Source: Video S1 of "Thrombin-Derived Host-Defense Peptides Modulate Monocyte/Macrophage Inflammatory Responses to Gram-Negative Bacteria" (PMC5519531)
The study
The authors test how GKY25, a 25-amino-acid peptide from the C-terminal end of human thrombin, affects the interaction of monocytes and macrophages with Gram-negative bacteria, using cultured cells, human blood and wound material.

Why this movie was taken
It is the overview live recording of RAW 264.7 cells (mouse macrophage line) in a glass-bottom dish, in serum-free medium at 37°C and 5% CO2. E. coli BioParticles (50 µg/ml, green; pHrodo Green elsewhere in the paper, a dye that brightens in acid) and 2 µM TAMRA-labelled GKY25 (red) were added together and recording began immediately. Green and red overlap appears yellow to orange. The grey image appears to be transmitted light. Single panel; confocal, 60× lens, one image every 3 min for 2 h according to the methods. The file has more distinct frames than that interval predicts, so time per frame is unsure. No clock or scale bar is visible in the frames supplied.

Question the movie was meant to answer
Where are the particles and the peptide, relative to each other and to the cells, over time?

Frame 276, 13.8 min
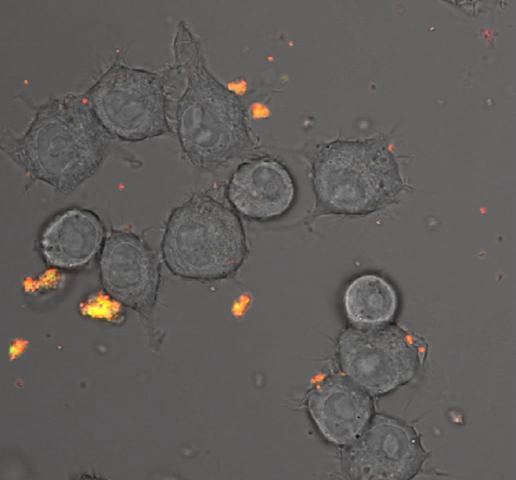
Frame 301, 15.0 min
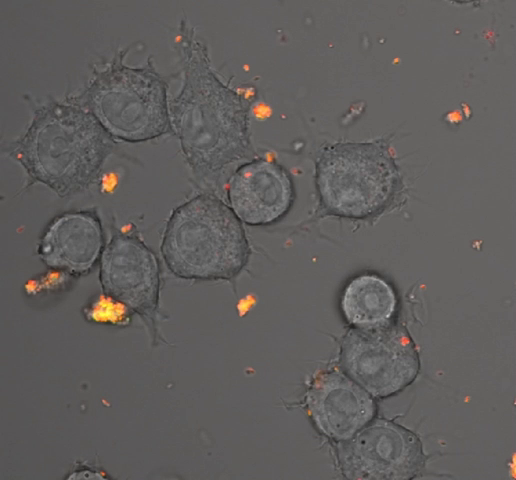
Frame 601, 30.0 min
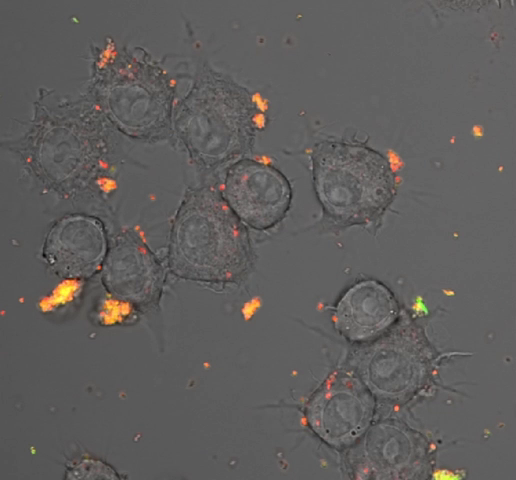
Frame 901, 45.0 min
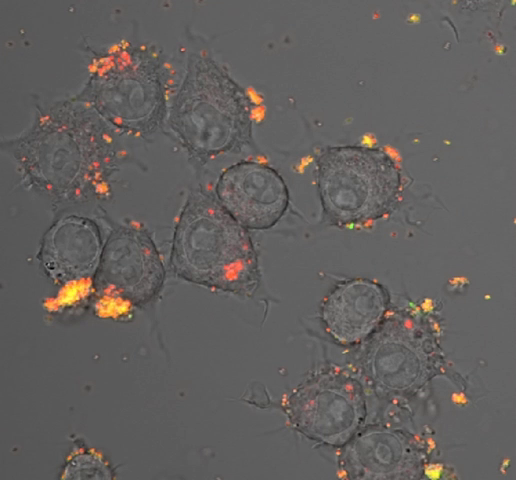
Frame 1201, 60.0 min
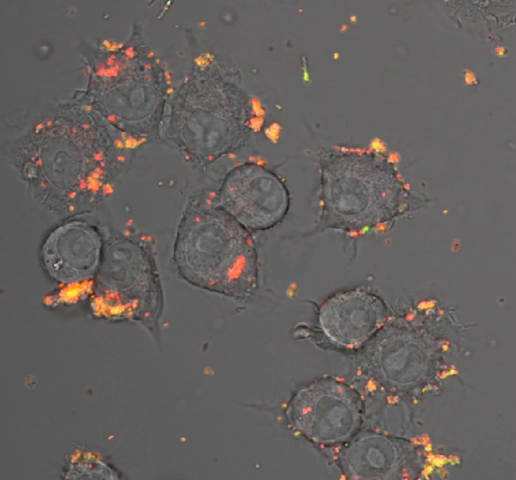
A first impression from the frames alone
Particle signal collapses as a whole aggregate enters while TAMRA-GKY25 persists. Seen: a double-labelled aggregate passes from the cell edge to beside the nucleus, and its particle-to-peptide ratio (from the notes) goes from about 0.46 while free to 0.29, then 0.13 in one 3-minute step. It then stays nearly flat, and the compact cargo remains peptide-dominated to the end. The round cell's outside clump kept a steady ratio over the same interval, so field-wide bleaching does not explain the step. Known: pHrodo should brighten in acid, whereas fluorescein-type dyes dim. Inference: the particle label here may not behave as pHrodo, or peptide and particle become rearranged in the phagosome so that energy transfer, quenching or breakdown removes the particle signal. A sharp step at entry could mark phagosome closure in single cells.

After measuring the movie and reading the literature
Swallowed bacterial clump abruptly loses its green signal
In one macrophage, a swallowed clump of green bacterial particles carrying red peptide lost more than half of its green signal between two 3-minute images while its red stayed; an acid-dimmed green dye would explain this, but neither the dye nor the acidity was tested.

The step is real in one aggregate of four followed into cells; its cause is untested. No dye check, pH block, unlabelled peptide or acceptor bleaching can be run on these files.

In the central macrophage a two-colour aggregate is free until 30 min, touches the corner at 33, sits in a cup of membrane at 36 and lies inside the cell outline, still orange, at 39 and 42. At 45 min it is red and beside the nucleus. The movie is 41 real images 3 min apart. Green/red runs 0.45, 0.32, 0.33, 0.27, 0.14 over 33-45 min, and the cargo stays at 0.13-0.18 to the end. Green in the brightest pixels falls 59 to 26 at the last step. A tracked outside clump varies about 4% per image over this period, and the rest of the field barely moves. A later cluster stuck outside the same cell keeps 0.30-0.48 while the internal cargo is 0.13-0.18.

Several measurements cut the other way. The three other aggregates decline gradually or only partly, with largest single drops of -0.41, -0.34 and -0.12 against -0.64 to -0.72 here; one outside rim region, whose contents change, falls by -0.36. Outside material reddens to 0.22-0.29 by 120 min, and free blobs can be as red as internal cargo. Core/rim scoring in another cell showed no inside drop. Summed red also dips at the step before recovering, so some focus contribution remains possible.

Video S2 supports an inside/outside contrast, in 14 of 15 images, but not the sharp step. One site turns from orange to red between 60 and 66 min, but no matching blob is there at 63 min, so it is not counted. Most inner blobs scored late were not red.

The timing, after engulfment rather than at it, suits an acid-dimmed dye in a sealed phagosome. Single FITC beads show such abrupt losses over 3-4 min. pHrodo Green particles brighten instead. The paper names pHrodo Green for plate and fixed-cell work but says only 'green-labeled' for the movies, so a fluorescein-type dye is my inference. Energy transfer, or acid-driven rearrangement of a peptide that oligomerises at pH 7.4 but not 5.0 in solution, remains open.

The source text, Figure 2, Figure S1 and the supplement report joint uptake but, where examined, no green loss. What is left is a caution: red internal spots in these videos need not be peptide alone.

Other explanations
1. FRET to, or quenching by, TAMRA-peptide, or peptide rearrangement in the phagosome. For: outside particles go green to orange within minutes and redden slowly later. Against: this does not by itself explain one step after closure; not tested. About 0.17.
2. Focus or z shift, or the particle part left behind. For: summed red drops 39% at the step and the clump moves inward; in S2 cargo vanishes from its site for an image, so objects do move out of view. Against: red recovers with green still low; green and red stay correlated in the mask at 0.84-0.92; no green remnant at the entry site; inner/outer contrast is also in a z-projection. About 0.12.
3. Peptide-only vesicles adding red. For: they sit beside the clump at 36-42 min. Against as sole cause: absolute green more than halves. About 0.06.
4. Proteolysis or loss of particle dye. Fits the slow cells better than a single step with a plateau. About 0.07.
5. Bleaching, display or compression. Against: the tracked outside clump and the rest of the field do not step at 42-45 min. About 0.03.

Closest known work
Nearest: PMC2699028 (passages opened). Single FITC beads in epithelial cells and fibroblasts drop abruptly as phagosomes acidify, 3-4 min. Same: sudden green loss after uptake. Differs: beads, known dye, no peptide, non-professional phagocytes. Left as new: only that one peptide-coated E. coli aggregate in a RAW cell does this with the peptide label retained.
PMC8065053 (passages opened): pHrodo Green E. coli BioParticles brighten after uptake; opposite sign.
PMC6861186 (passages opened): pHrodo Red E. coli BioParticles and phagosome acidification in macrophages by flow cytometry.
PMC7699335 (passages opened): this peptide oligomerises at pH 7.4, not pH 5.0, cell-free and at far higher concentration.
PMC5577653 (passages opened): TAMRA lactoferricin peptides did not colocalise with M. avium in macrophages.
PMC7076200, PMC4738315: not opened, abstracts in search only (bacterial aggregation by thrombin fragments; self-quenching of labelled peptides).

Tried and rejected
Held frames: excluded as a cause; 3-min steps. Texture cell mask merges cells with outside clumps; used only to isolate free blobs. Core/rim circles in the rim-loaded right cell came out against an inside drop (core 0.30-0.46, rim 0.24-0.38); the core circle may include rim material, so uninformative rather than supportive. Free blobs range from below 0 to 1.4, medians often 0.15-0.25, so a low ratio alone does not mark internal cargo. Round-cell clump past 45 min merges with its neighbour, so only 21-45 min is the null. Second step in S2: sought, not confirmed because identity is lost at 63 min. Ellipse scoring in S2 is rough and a projection.

